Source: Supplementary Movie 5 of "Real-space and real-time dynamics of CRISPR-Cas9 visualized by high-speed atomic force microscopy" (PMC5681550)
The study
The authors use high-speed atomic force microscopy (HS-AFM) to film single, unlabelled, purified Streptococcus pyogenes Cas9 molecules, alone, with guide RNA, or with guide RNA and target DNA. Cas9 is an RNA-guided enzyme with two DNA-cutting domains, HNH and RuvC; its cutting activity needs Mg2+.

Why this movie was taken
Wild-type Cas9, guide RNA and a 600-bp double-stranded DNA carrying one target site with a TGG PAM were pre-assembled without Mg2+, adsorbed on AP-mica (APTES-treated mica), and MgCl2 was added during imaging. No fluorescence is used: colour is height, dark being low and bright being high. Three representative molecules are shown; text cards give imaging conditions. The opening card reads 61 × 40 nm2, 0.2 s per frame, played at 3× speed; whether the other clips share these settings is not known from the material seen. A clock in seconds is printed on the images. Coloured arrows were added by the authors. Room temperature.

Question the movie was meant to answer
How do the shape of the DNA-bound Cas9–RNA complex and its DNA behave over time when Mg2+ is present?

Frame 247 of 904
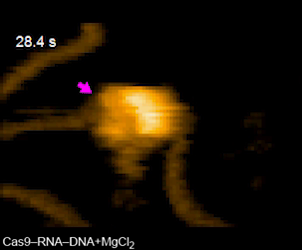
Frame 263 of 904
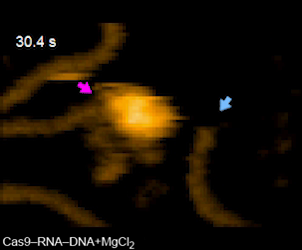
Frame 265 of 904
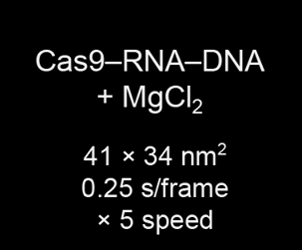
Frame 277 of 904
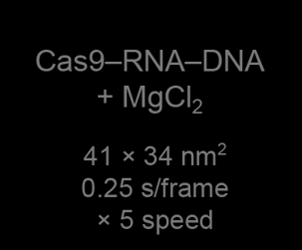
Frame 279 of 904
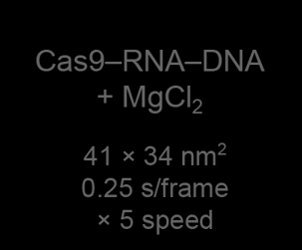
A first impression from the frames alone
The departing arm moves to the tapered end before it is released. Seen in frames: in molecules 1 and 3 the arm that later parts first leaves its entry point on the lower flank. It re-attaches at the tapered end and stands more upright beside the protein (28-28.4 s in molecule 1, from 5.25 s in molecule 3), and only then separates. The relocated state lasts about 1 s in one molecule and about 10 s in the other. Inference: this could be a 'cut but weakly held' intermediate, in which the duplex end has left its channel and touches the protein only at its rim. In molecule 3 the arm moves just before the central peak drops, so the arm may loosen before the shape change rather than after it. The view 'domain shift, then release' does not predict this. Both molecules lie in similar orientations, so surface geometry could also favour this path.

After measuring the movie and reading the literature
DNA arm shifts along Cas9 before visible release
In two of three filmed Cas9 molecules, the DNA arm that later breaks free first swings from the protein's lower side to its tapered end and rests there for about 1 or 10 seconds, but the film cannot tell whether the enzyme, the surface or the scanning probe causes this.

What cannot be shown comes first. The film carries no signal for cutting, no strand label and no change of probe force, so whether the DNA was cut, and whether enzyme, mica or probe holds it, is untested. The arm-length test, added to ask whether hidden DNA had come out, gave a mixed answer.

Cas9 holds the PAM side of its target in a groove. The authors report that this side looks about 2.7 nm longer after release, and they suspect probe contact helps dissociation.

Two of three molecules show an extra stage. In molecule 3 the arm enters the lower flank at a steady angle, makes one brief excursion, and from 5.25 s stands upright at the tapered end until marked release at 15.75 s. The other arm stays put. In molecule 1 the same stage lasts about one second, while the protein visibly breaks up. Molecule 2, shown in Fig. 3a, is released straight from its flank.

In molecule 3 the visible arm lengthens by 2.9-4.1 nm at the move under all seven settings, as expected if hidden duplex came out. But it shortens by 1.2-1.7 nm while parked, and the free arm is only 0.5-2.1 nm longer than the original. DNA sliding in from outside the view, or geometry, must contribute. Molecule 1's gain rests on four scans. Two control arms trace quietly; a third does not. None of five control molecules shows a jump followed by loss, though tracking near the GFP tag is unreliable.

On balance the duplex in molecule 3 probably left its channel before the marked release; for molecule 1 this is about even. Simple pivoting remains possible, and surface or probe handling is as likely as the enzyme to explain the move or parking.

In molecule 3 the arm is upright one scan before the central peak falls. That is one event.

The paper pictures this without comment. Fig. 4, which looks like molecule 3, has the arm at the flank in the high state and upright beside the REC1 end in the low state. Its model suggests that the arm is the PAM side and moved from PI towards REC1. The text names no such step.

Staged release is known, with the PAM-distal end leaving first. What remains new is the parked stage in two molecules and the caution that a release scored by visible separation can come late. Scan-by-scan contact and length in the authors' other +Mg2+ recordings, at several probe forces, would test it.

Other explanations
1. Probe/surface origin: the arm is pushed by the tip and held by AP-mica, not by Cas9. FOR: the authors suspect probe-assisted dissociation and report strong AP-mica interactions; streaks at 28 s and break-up in molecule 1; 2-4 nm gaps while parked. AGAINST: repeated contact at the rim. About 50% as cause of the move or parking; compatible with the duplex having left its channel.
2. Arm pivots or bends with the duplex still buried. FOR: reversible excursion at 4.5-5.0 s; part of the apparent lengthening may be geometry or DNA sliding in from outside the field, since length varies 1-2 nm while parked. AGAINST: projecting end, gaps, no jump-then-loss in 5 controls. About 25%.
3. Domain shift uncovers or pushes the arm. FOR: central peak drops within one scan; Fig. 4 pairs the flank arm with the high state and the upright arm with the low state. AGAINST: in molecule 3 the arm is upright at 5.25 s with the peak still high. About 20%.
4. Damage to the protein frees the arm. FOR: molecule 1's area loss. AGAINST: molecule 3's area mostly stays about 150-185 nm2. About 40% for molecule 1 only.
5. Drift or scan distortion. AGAINST: about 40 scans, other arm fixed. Under 5%.

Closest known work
Nearest: PMC5681550 (source, opened): same data; release, 2.7 nm lengthening, and Fig. 4 picturing both arm positions. Left as new: calling the relocation a separate stage, timing it, and noting it preceded the height drop in one molecule.
PMC12217974 (opened): SpCas9 cryo-EM and gels; PAM-distal product leaves first, PAM-proximal stays bound. Staged release, opposite end.
PMC7534634 (opened): SaCas9 drops PAM-distal DNA, keeps the PAM, later dissociates. Stepwise, other enzyme and end.
PMC10643121 (opened): SpCas9 holds both broken ends; slow dissociation. No positional intermediate in the passages read.
PMC13622844 (opened, passages): HS-AFM of other Cas9/IscB R-loop states; no release path in the passages read.
PMC7496922 (abstract only): HS-AFM tip can disrupt strong binding.

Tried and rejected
Rotation or drift. 'Always precedes release': rejected, 2 of 3. 'Lengthening equals the paper's 2.7 nm': withdrawn as a measured match; the net gain in molecule 3 is 0.5-2.1 nm. My first orientation argument, from turning Fig. 3a by 180 deg, was dropped for Fig. 4. Two early length tracers ran into the body and were discarded. Molecule 2's length and the sustained-shift tracker near GFP and ragged bodies are unreliable. A correlation trace did not match molecule 1 to Supp. Fig. 4 Mol 1.

